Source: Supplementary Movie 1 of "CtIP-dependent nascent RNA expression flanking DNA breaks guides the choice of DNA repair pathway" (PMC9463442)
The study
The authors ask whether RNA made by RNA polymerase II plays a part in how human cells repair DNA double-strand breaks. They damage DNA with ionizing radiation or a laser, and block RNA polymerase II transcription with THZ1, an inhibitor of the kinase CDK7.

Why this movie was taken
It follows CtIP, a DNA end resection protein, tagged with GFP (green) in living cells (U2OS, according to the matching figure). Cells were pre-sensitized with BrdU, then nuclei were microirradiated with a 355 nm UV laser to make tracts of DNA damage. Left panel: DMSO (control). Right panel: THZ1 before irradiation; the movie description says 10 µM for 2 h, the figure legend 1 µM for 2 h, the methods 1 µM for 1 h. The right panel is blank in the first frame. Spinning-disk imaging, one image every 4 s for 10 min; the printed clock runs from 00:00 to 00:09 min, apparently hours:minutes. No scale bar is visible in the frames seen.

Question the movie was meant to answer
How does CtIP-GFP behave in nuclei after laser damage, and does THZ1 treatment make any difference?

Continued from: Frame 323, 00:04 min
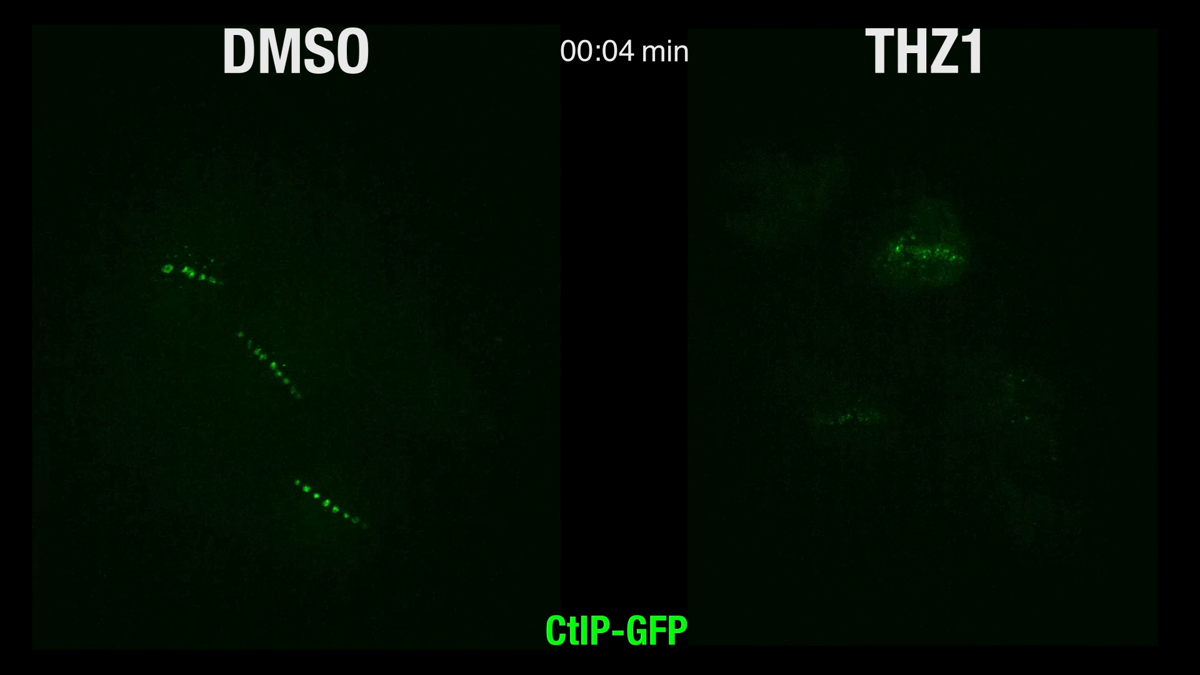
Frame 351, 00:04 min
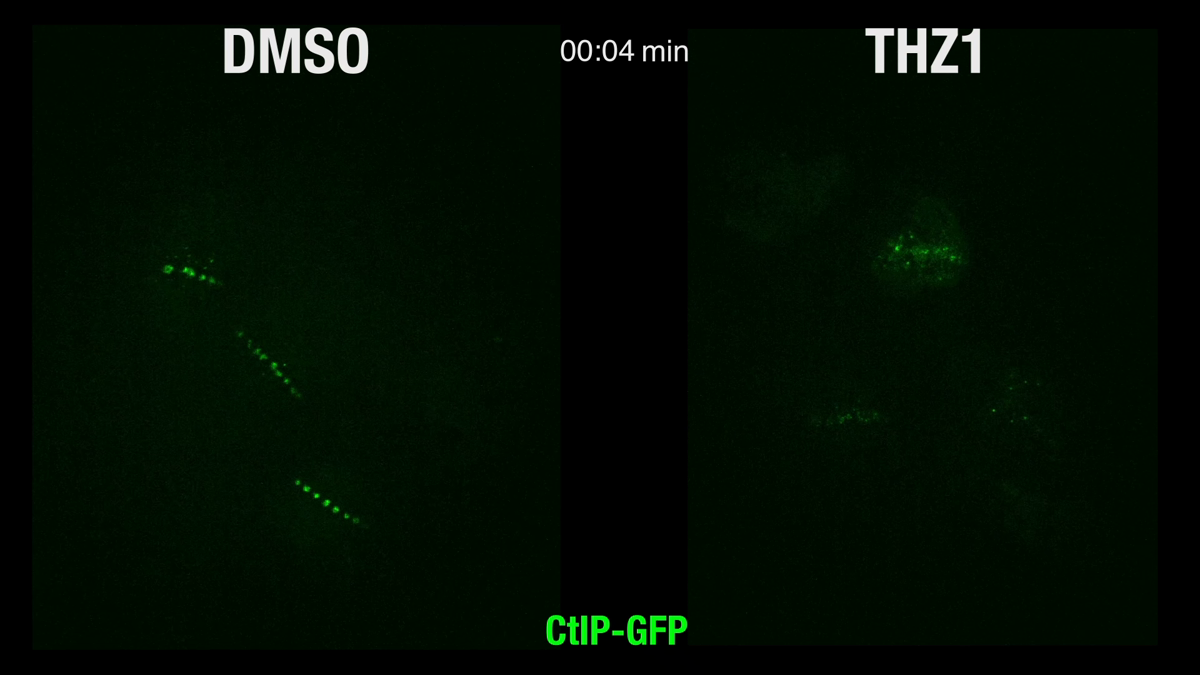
CtIP is being lost slowly from all three control lesions while the treated tracks hold their plateau. Each DMSO track loses about 6–8% of its contrast, including the lowest, which had held until now, and the weakest beads at the track ends fade from view first. Bead positions do not change, so CtIP remains tied to the damaged chromatin. A similar fractional loss in every control cell fits bleaching, a shared focus drift or general release better than a special event in one cell. The outermost bead of the uppermost track looks less clearly hollow now, so my inference of a heavily damaged core needs caution.

Under THZ1, the lobed nucleus keeps its stripe and off-track puncta at steady brightness, and the neighbour's track neither strengthens nor disappears. Because the treated tracks do not dim over the same interval, bleaching alone would have to be stronger in the control panel. The third nucleus keeps several discrete foci, although individual ones brighten and fade. They were absent before irradiation, so CtIP has probably been recruited to scattered sites there, even though they do not make a clear laser line.

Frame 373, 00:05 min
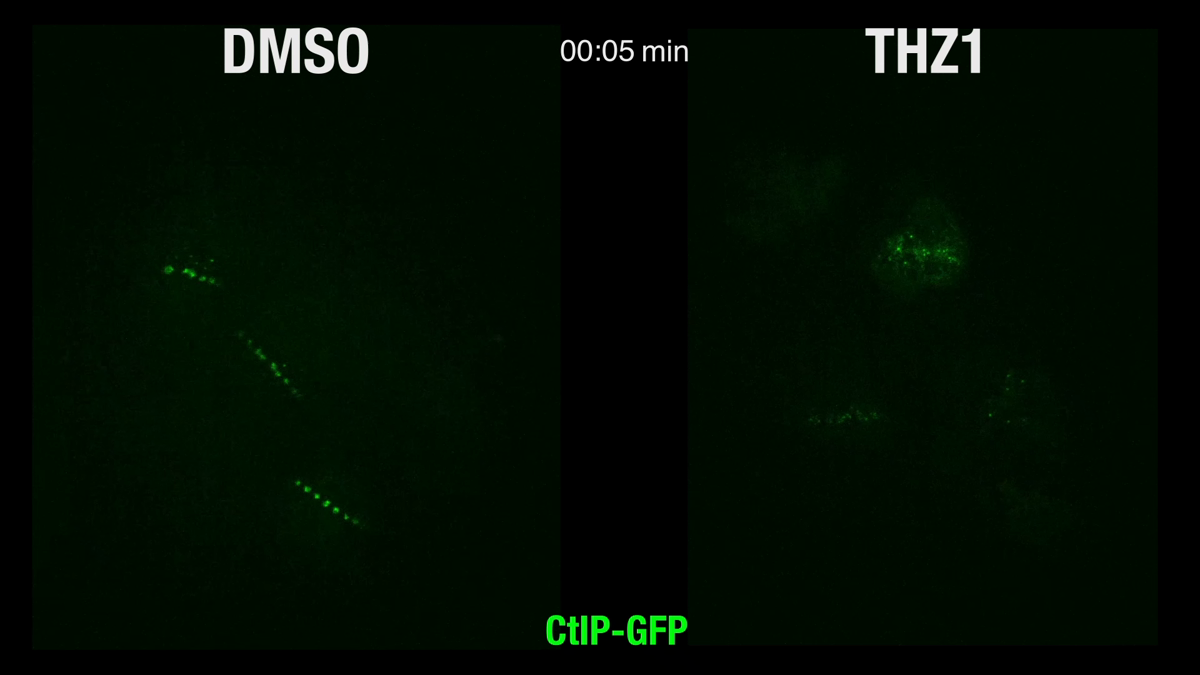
CtIP loss from the control lesions speeds up, while the treated tracks dim only slightly. All three DMSO tracks lose about a fifth of their contrast over this short interval, with the upper end of the middle track fading most visibly. Because the three cells now fall together, faster release in one cell is no longer needed to explain the decline. Bead spacing is unchanged, so the damaged chromatin is not visibly moving or clustering over these minutes.

Under THZ1, the lobed nucleus's stripe and the neighbour's track each lose only about 5%, and diffuse CtIP stays steady, so free protein is still available without a visible rise in bound protein. The difference between panels means equal bleaching cannot account for the whole control loss. More release in control cells, a focus shift or stronger illumination in that panel could do so. In the third nucleus, several foci recur in roughly the same arrangement despite flicker, as expected of real CtIP sites. They form no clear line, and whether the laser hit that nucleus is unknown.

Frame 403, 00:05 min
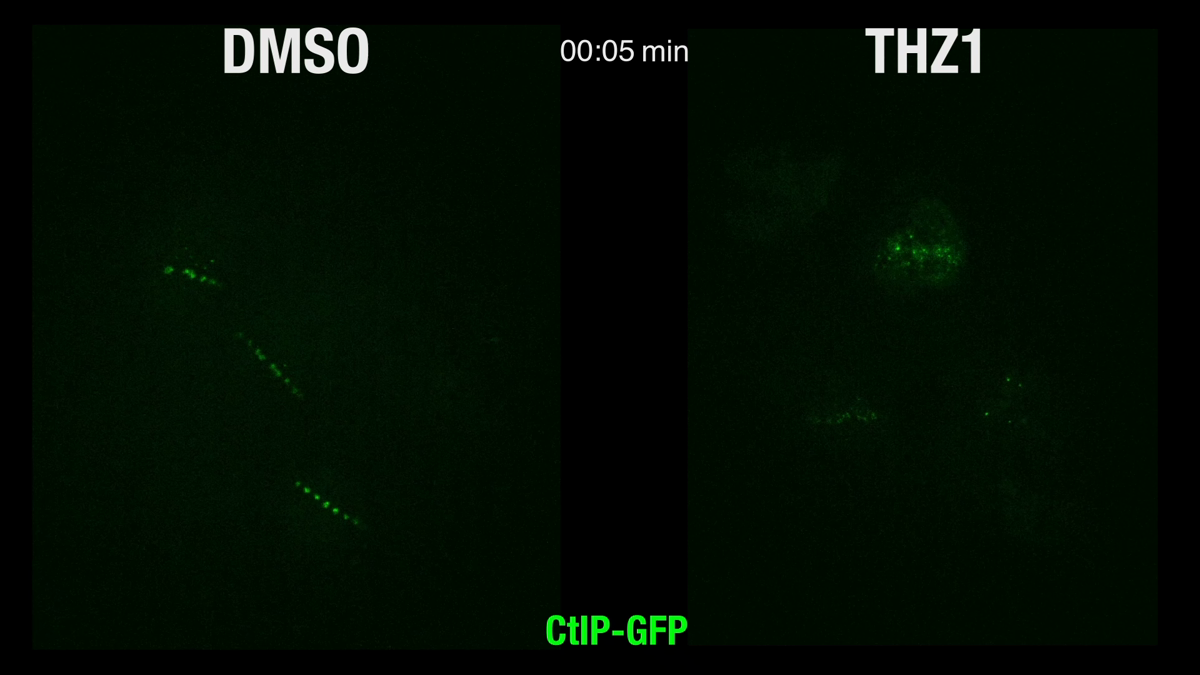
CtIP keeps leaving view at the control lesions, but not at the treated ones. The three DMSO tracks lose a further 13–18% of their contrast, including the lowest, whose lower end dims most, while the lobed THZ1 nucleus's stripe and its neighbour's line keep theirs. Bleaching at an equal rate would dim both panels, so it cannot be the whole cause. Control lesions may be releasing CtIP as breaks are processed, but diffuse CtIP does not rise in those nuclei to match, so a focus shift or loss of fluorescent protein must also be considered.

In other work, CtIP that lacks a cluster of CDK sites reaches laser damage normally at first but leaves more slowly than the normal protein [PMC3585124]. Better retention under THZ1 could therefore come from reduced CDK activity, though nothing here reports CtIP phosphorylation.

About five minutes in, available CtIP is still not building a control-like track in the lobed nucleus. The third nucleus shows fewer foci, but they have flickered throughout, so this is not evidence that CtIP structures have dissolved.

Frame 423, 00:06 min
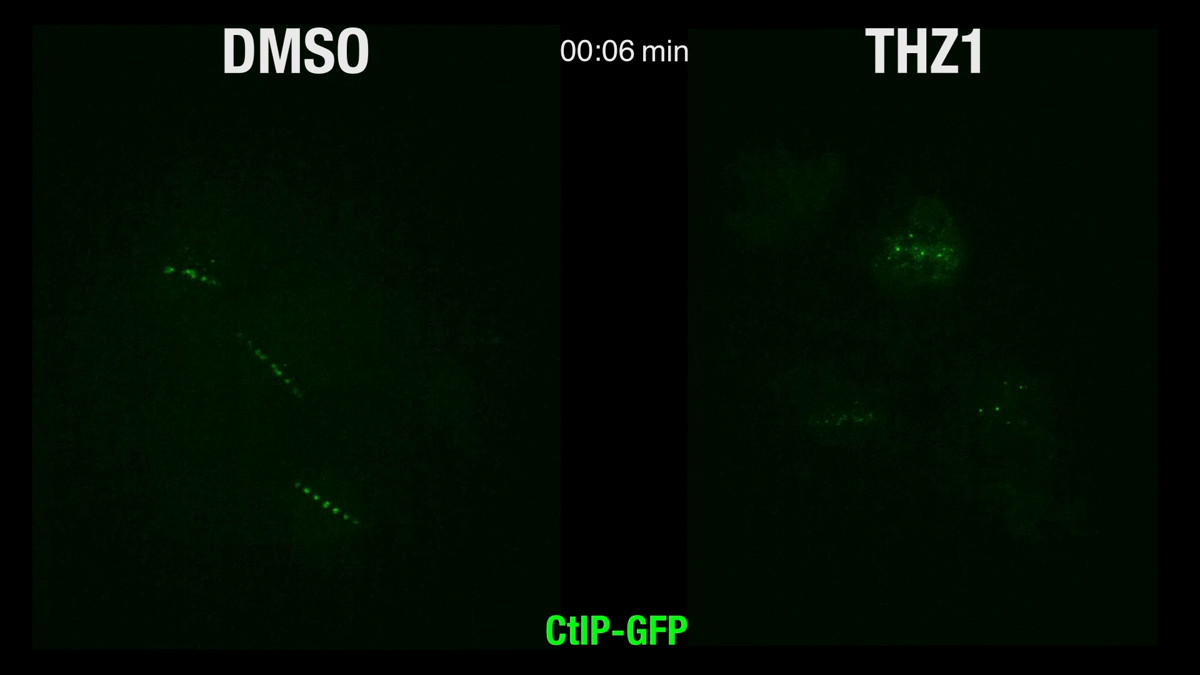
CtIP continues to fade from the control lesions, by about a tenth in each of the three tracks, while their bead order and spacing stay the same. The lowest track loses as much as the others, so its dimming is a sustained decline rather than a fluctuation. Loss in step across three cells, without a rise in diffuse CtIP, fits a shared cause such as bleaching or focus at least as well as release from repaired breaks.

Under THZ1, the lobed nucleus's stripe now loses about a tenth too, its first clear decline, and the finer grain gives way to a few foci that stand out. Those foci were already there and barely brighten, so CtIP looks retained at its strongest sites rather than newly loaded, though smoother image encoding exaggerates this. Diffuse CtIP stays about level. The neighbour's track stays faint and patchy. In the third nucleus, one punctum appears beside an older one and persists. It could be CtIP gathering at a single site, or a stable structure moving into focus, but it adds no laser track.

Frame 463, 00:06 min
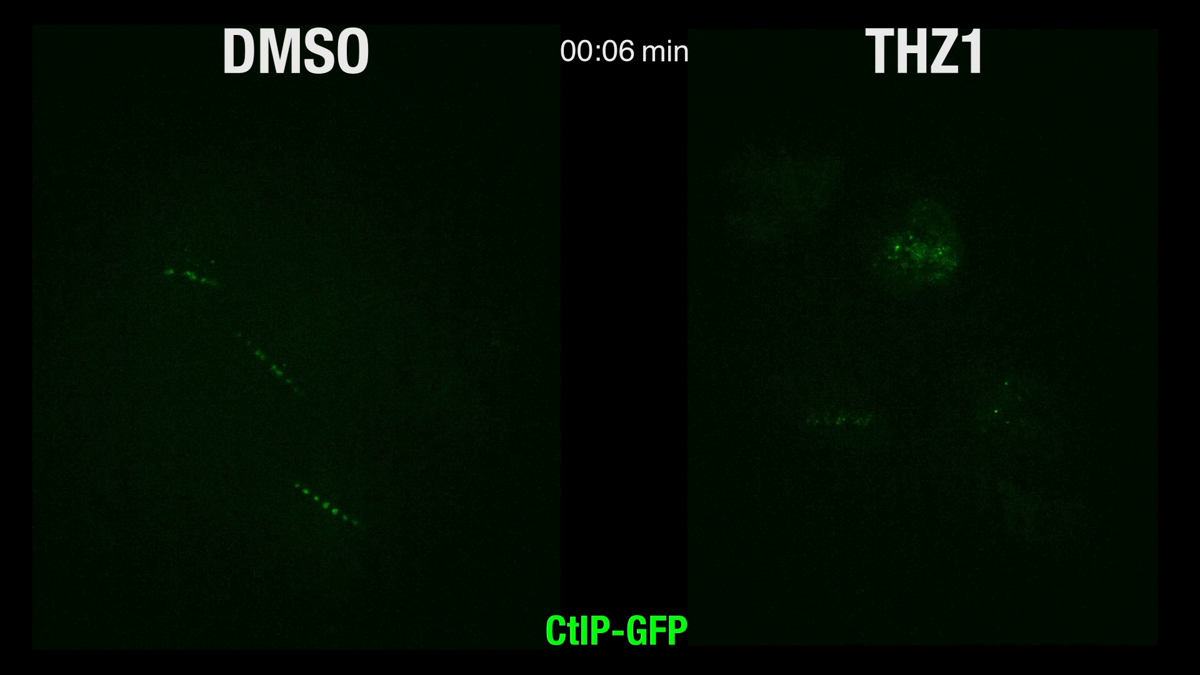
CtIP remains on the same control lesions but keeps declining, faster than the treated tracks. The uppermost DMSO track loses about a third of its contrast, the middle about a quarter and the lowest about a sixth, while their beads stay in place and in order. Over the same time the treated stripe and line lose only about 3%. Equal bleaching cannot explain that contrast, so net release as breaks are processed, focus drift in the control panel, or heavier bleaching there remain open. The beads neither spread nor merge as they fade, so the remaining CtIP is still confined to the damaged chromatin.

Under THZ1, the lobed nucleus still holds its stripe within diffuse CtIP, and its fine grain is visible again, so much of the loss of grain I reported was an encoding effect rather than CtIP leaving weaker sites. The neighbour's faint track neither grows nor vanishes. In the third nucleus, the older of the two neighbouring puncta has faded, while the newer one persists and is now the brightest. CtIP thus turns over, or moves through focus, at single sites over about a minute. The treated cells still show no late catch-up.

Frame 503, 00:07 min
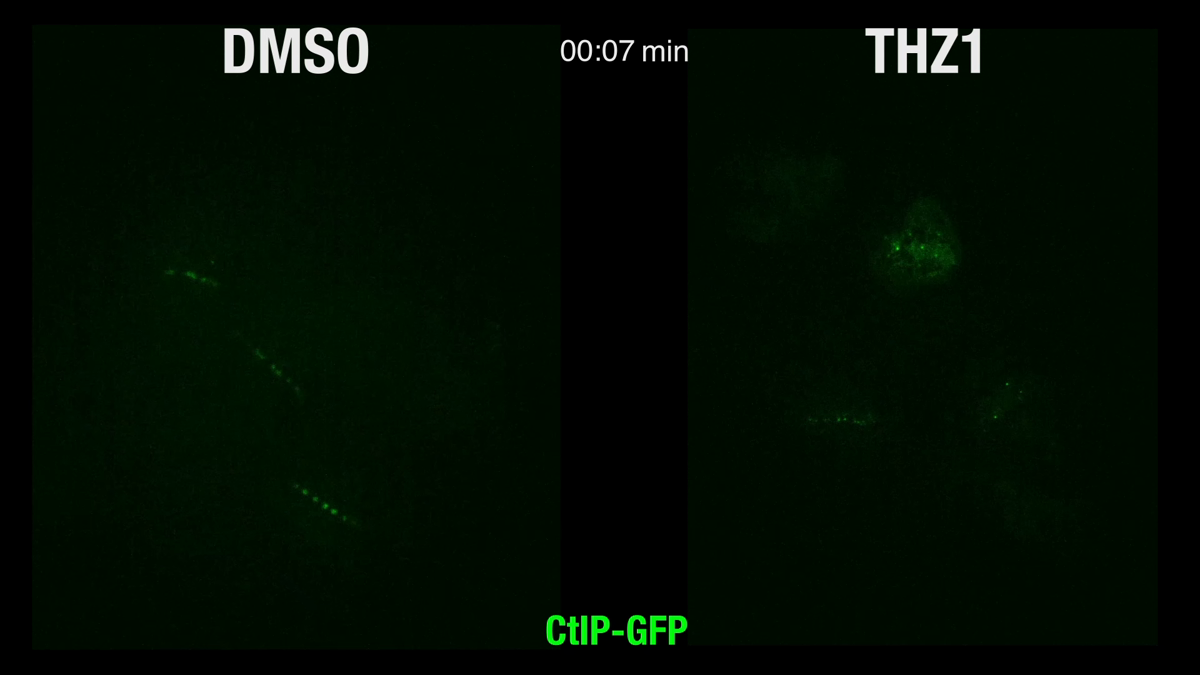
CtIP is still declining at the control lesions. The uppermost and middle DMSO tracks lose about another third of their contrast, and the middle one's upper end is almost lost, while the lowest loses about a fifth and keeps its central beads. Of the puncta beside the uppermost track, only one remains clear. Beads keep their order and spacing, so the remaining CtIP stays on the damaged chromatin. Diffuse CtIP falls together with the beads, so released protein is not visibly refilling the nucleoplasm. Focus change, bleaching or loss of the fluorescent protein must account for part of the decline.

Under THZ1, the stripe and the neighbour's line lose less than a tenth. The neighbour's track looks thinner and crisper only at the end, as image texture smooths in both panels, so this is not good evidence of late loading. In the third nucleus, the punctum that appeared near 00:06 is still present, with weaker ones around it that come and go, and they form no line. The gap between conditions has narrowed sharply: the lobed nucleus's stripe now stands out more than the two fainter control tracks, through control loss rather than treated cells catching up.

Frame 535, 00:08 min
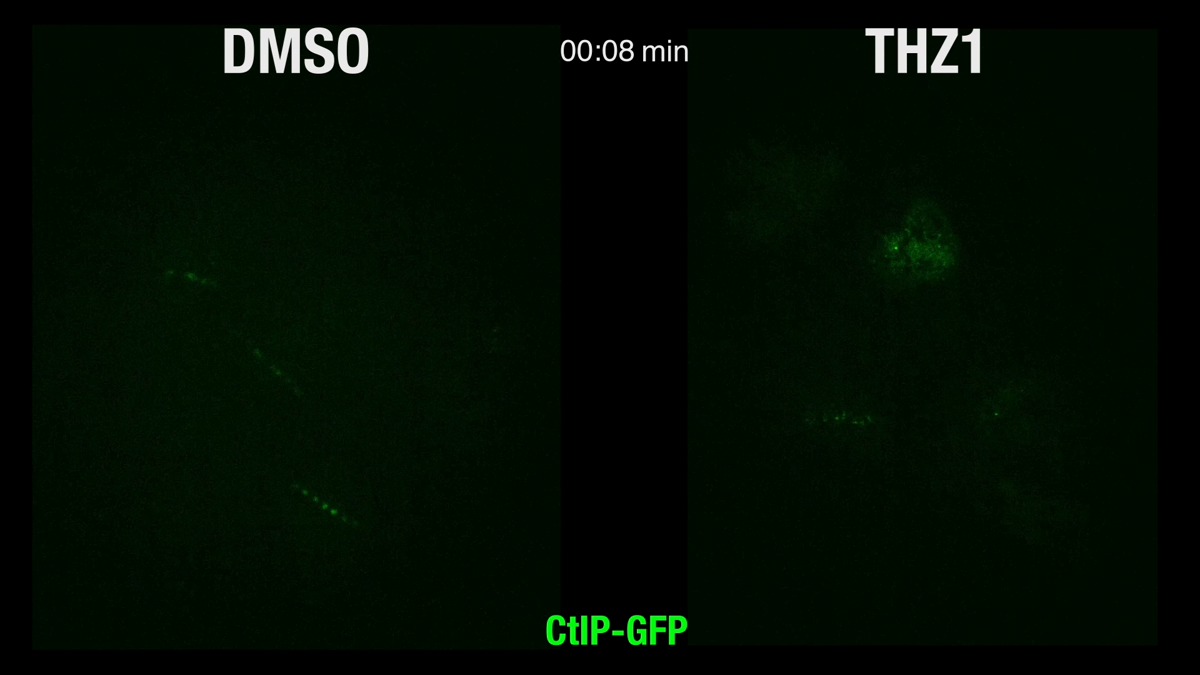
CtIP keeps declining slowly at the control lesions, where the uppermost and middle DMSO tracks dim further and the lowest still holds its central beads best. The last clear punctum beside the uppermost track also sinks almost to background. Because that off-track CtIP fades along with the beads, bleaching or a focus change is at least as likely as release from processed breaks. The surviving beads keep their spacing, so the remaining CtIP stays on the damaged chromatin.

Under THZ1, the lobed nucleus retains diffuse CtIP, but its stripe stands out less from the surrounding grain and only one focus remains prominent. This could be slight net loss from the lesions, though the stripe's contrast has fluctuated before. The neighbour's track returns to a patchy line, supporting my view that its earlier crispness was not late loading. The third nucleus is left with one clear punctum, at a recurring position. CtIP is therefore fading or holding in both conditions, and treated cells still show no catch-up about eight minutes in.

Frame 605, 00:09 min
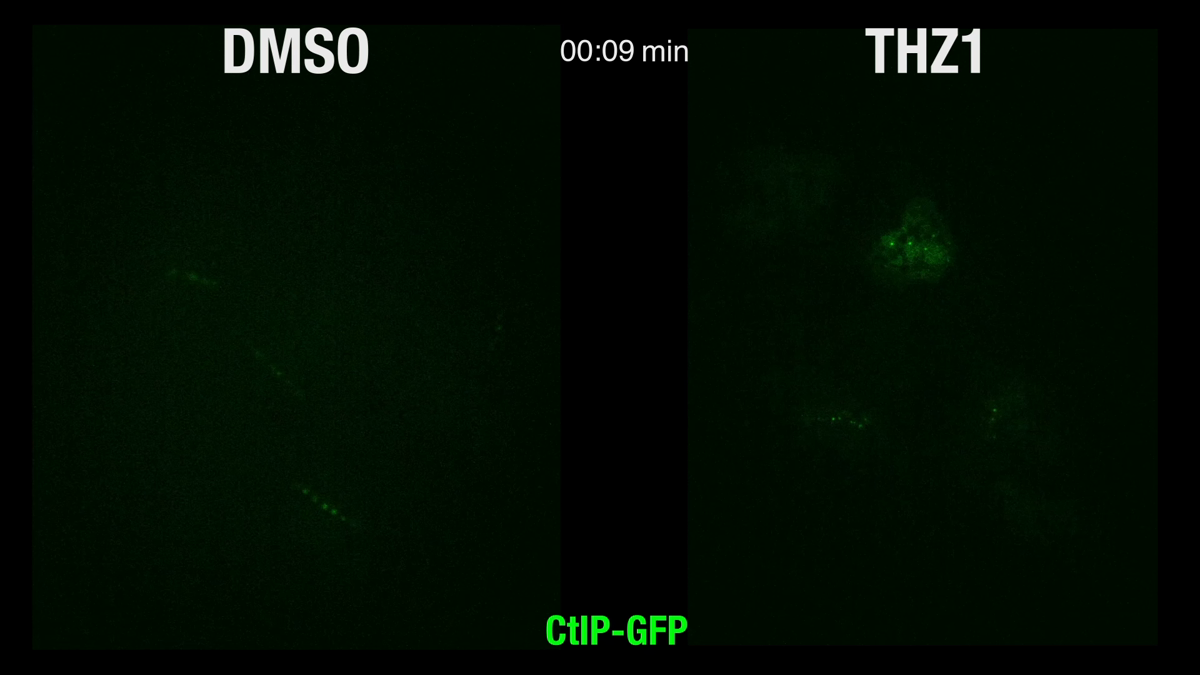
CtIP is still fading from the control lesions, while the treated cells largely hold their weaker tracks. The uppermost and middle DMSO tracks are now faint lines with few distinct beads, and the lowest dims too but keeps its central beads, which have not broadened. The remaining CtIP is thus still on damaged chromatin, and simple defocus is a poor explanation in that cell. Release alone is also incomplete: since their peak, the control nuclei have lost about two-thirds or more of their total CtIP signal, beads and diffuse pool together.

Under THZ1, the lobed nucleus has lost only about a seventh of its total signal. Two or three foci stand out along its stripe, so the slight net loss I suggested there was probably fluctuation. The nucleus now looks about a fifth narrower than at the start, and its stripe merges into a granular network. Rotation or a focal shift would explain both. The neighbour keeps a short row of foci that has dimmed slightly, and the third nucleus's foci still form no track.

By nine minutes, the middle control track is fainter than the treated neighbour's, through control loss. Over the whole movie, THZ1 appears to weaken and somewhat slow CtIP recruitment without abolishing it, but few cells and uneven expression limit that conclusion.

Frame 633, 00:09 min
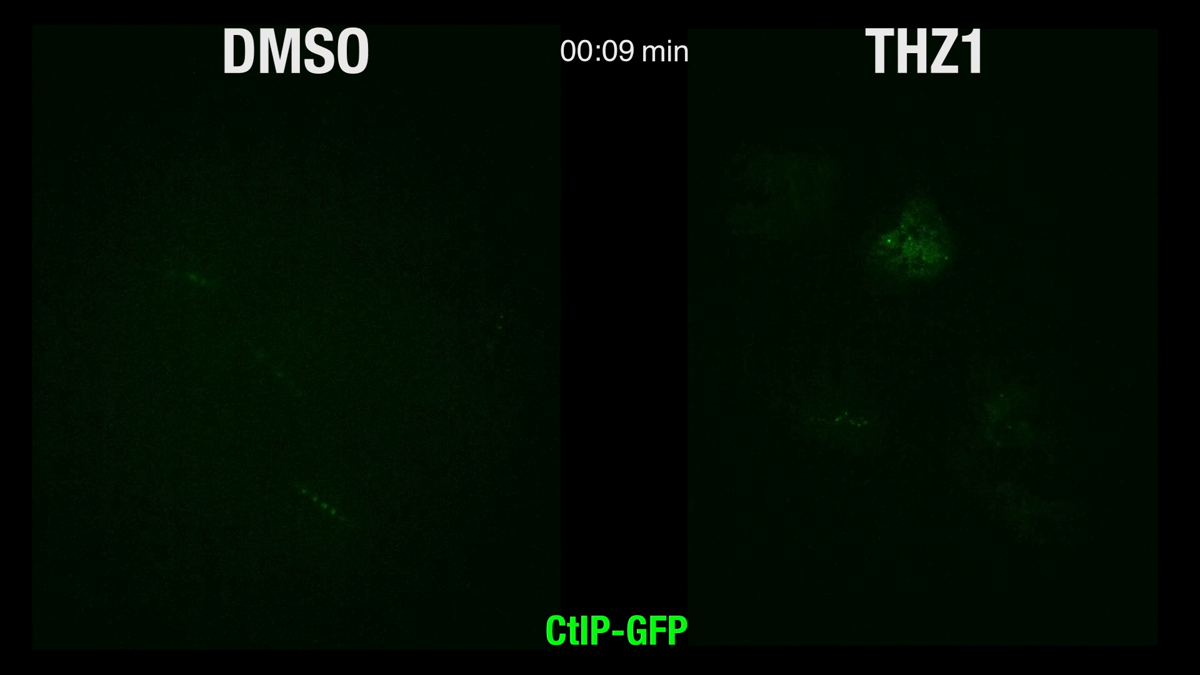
CtIP keeps its existing distribution in both conditions, with slow loss from the control lesions and no new recruitment. The uppermost and middle DMSO tracks are barely above background, while the lowest still holds its central beads in order, so the remaining CtIP is still tied to damaged chromatin.

Under THZ1, the lobed nucleus keeps its diffuse pool and one strong focus, although a second focus on the stripe weakens. The neighbour retains its short row of foci, and specks in the third nucleus come and go without forming a line.

The treated neighbour's persistence while the controls fade continues to argue against equal bleaching as the whole cause. Control lesions may be releasing CtIP as breaks are processed, or slow loading under THZ1 may offset bleaching, but their diffuse pool has faded as well, so released CtIP is not collecting in the nucleoplasm. Focus drift or stronger bleaching in the DMSO panel could produce the same difference. The early contrast, weaker and somewhat slower CtIP accumulation under THZ1, remains the firmer result, and resection itself was not measured.

